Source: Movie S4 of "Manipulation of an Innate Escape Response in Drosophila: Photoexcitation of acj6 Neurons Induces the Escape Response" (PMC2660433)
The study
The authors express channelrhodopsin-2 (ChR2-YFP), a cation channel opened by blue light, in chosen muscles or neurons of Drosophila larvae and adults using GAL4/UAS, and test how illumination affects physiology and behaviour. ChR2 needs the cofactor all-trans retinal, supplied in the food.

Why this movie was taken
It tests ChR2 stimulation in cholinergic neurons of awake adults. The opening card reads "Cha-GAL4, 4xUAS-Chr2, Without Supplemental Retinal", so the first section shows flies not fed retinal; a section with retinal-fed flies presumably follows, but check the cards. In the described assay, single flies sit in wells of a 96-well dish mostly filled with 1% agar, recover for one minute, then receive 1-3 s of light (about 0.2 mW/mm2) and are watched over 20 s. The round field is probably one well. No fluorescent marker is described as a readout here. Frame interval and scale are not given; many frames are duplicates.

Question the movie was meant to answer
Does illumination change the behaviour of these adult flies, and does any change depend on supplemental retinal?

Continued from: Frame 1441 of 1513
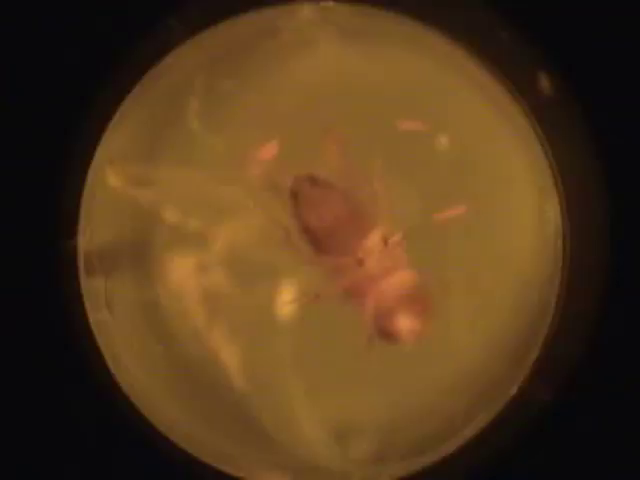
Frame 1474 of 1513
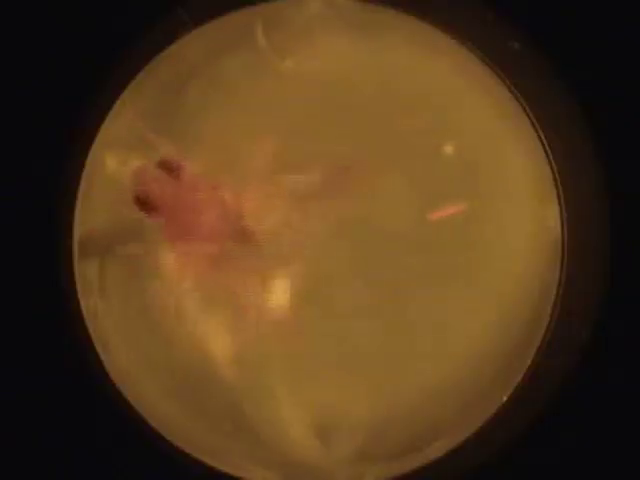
The fly shown now is in an orderly stance, but the movie does not show how it got there, so it cannot settle whether the preceding stillness was rest or slow recovery. Between frames 1441 and 1444 the fly lying mid-well is replaced by one facing the opposite wall with both eyes visible. The well's rim and marks, fixed throughout the section until then, shift in the same step, so the recording was very probably cut. The time elapsed is unknown, and even another fly is possible; this change should count neither as righting nor as a light response.

From 1447 to 1468 the head and thorax stay nearly in place while the wings are held well apart, with one broadening slightly. Such wing spreading could be residual drive to wing-posture muscles or simply this fly's habit, since a similar gap between the wings was present before the first pulse.

At 1471 the head and thorax shift away from the wall and the wings blur, so the fly makes a brief, fast movement that is easing by 1474. The well keeps its dark lighting, so this movement looks spontaneous, with its own circuits, not ChR2, as the likely source.

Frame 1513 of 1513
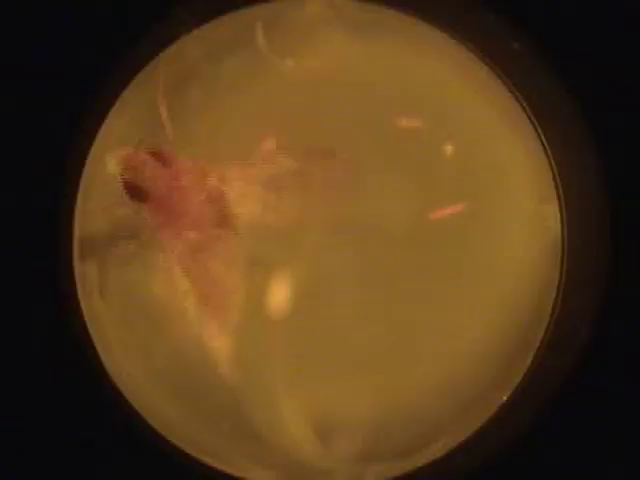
The fly ends the movie settling after its brief movement and holding its stance in the dark, so its motor circuits can produce graded movement without being driven by light. From frame 1474 to 1493 its head and thorax shift back toward the wall, and a slender leg stays extended ahead. It then keeps nearly the same position to 1513, with only slight adjustments. No stimulation tint develops, so this movement was probably spontaneous. Because the recording was probably cut before this sequence, it cannot be read as recovery at a known time after the last pulse.

The wings remain spread well apart throughout. With ChR2 closed, this is not direct channel current; it could be lingering circuit activity, wing damage or this fly's habit.

Across the movie, all four pulses given to the retinal-fed fly were followed at once by violent movement, twice carrying it across the well. The unsupplemented fly, under four longer pulses, made at most one coordinated turn and small shifts of stance. That supports retinal-dependent ChR2 activation of cholinergic circuits. So few animals, and no retinal-fed fly lacking ChR2, leave enhanced visual startle incompletely excluded.

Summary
Cha-GAL4 places ChR2 in cholinergic neurons, which carry much of the fly's sensory input and central excitation. Light on retinal-loaded channels should depolarise many of these neurons together and reach muscle indirectly, through motor neurons.

The unsupplemented fly (frames 133–716) received four pulses, at about 199–247, 307–353, 409–453 and 622–670. It moved along the wall in the dark before the first, swung its head late in the first (226–232), made a coordinated turn of roughly 50 degrees during the second (322–352), stood through most of the third, and shifted slightly at the fourth onset (622–628). Similar small shifts also occurred in the dark (394–403). It never lost posture.

The retinal-fed fly stood quietly in the dark (866–943). It also received four pulses, each of only about 30 frames. At 946 it was flung or jumped across the well by 949, then rolled on its side or back with legs spread until the light faded. It righted itself at 1003–1021. Under light at 1057–1087 it lifted its wings, backed off and reared, and kept lurching in the dark to about 1123. At 1159 it reared, then crossed the well at 1168–1174. At 1291 its legs were flung outward and its body swung round by 1303. It then moved little until 1441. The sequence from 1444 follows a probable cut in the recording and shows a fly standing in the dark, so it does not document recovery.

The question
Largely yes, for these animals. Every pulse in the retinal-fed fly was followed within a few frames by strong movement (946–949, 1057–1060, 1159–1162, 1291–1294), against quiet dark baselines at 907–943 and 1262–1288. Its movement during light was several times that of the unsupplemented fly of the same genotype, whose pulses were longer and whose movements stayed coordinated. This supports a retinal-dependent response, probably through ChR2 in cholinergic neurons. The movie seems to show only one fly per group, and has no retinal-fed fly lacking ChR2, so stronger visual startle is not excluded. The displacement paths were barely sampled, so jump, flight and convulsion cannot be separated, and paralysis is not established.

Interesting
A patch glows on the head under light in both groups (409–448, 622–667; 1066–1081, 1162) and along the fed fly's ventral thorax (952–970, 1291–1315). In both flies it rises much more than the surrounding agar, and it is strongest over the thoracic midline of the fed fly. It may be ChR2-YFP in the brain and thoracic ganglia, which would mean some protein is present without added retinal. Confidence is moderate for the fed fly and low for the unsupplemented one, where the patch only matches the lit agar in tint, since reflection or autofluorescence could contribute. Test with flies lacking ChR2-YFP, and dissected nervous systems from both diets.

The response does not have one fixed time course. In the last pulse a burst ends within about 15 frames while the light is still on (1306–1315), but in the first two pulses movement continues until light-off. ChR2 current sag, depolarisation block or sustained muscle contraction could explain the early stop; a change across repeated pulses could too. Confidence is moderate for the pattern, low for the cause. Test with high-speed video and motor neuron or muscle recordings during graded pulses.

Movement outlasts the light, then differs between pulses: the fly rights itself at 1003–1021 after the first, lurches to about 1123 after the second, but after the fourth makes only small adjustments up to 1441. Lingering network activity, circuit fatigue or simple rest could explain this. Confidence is low. Test by varying pulse number and interval in many flies and measuring righting and walking latency.

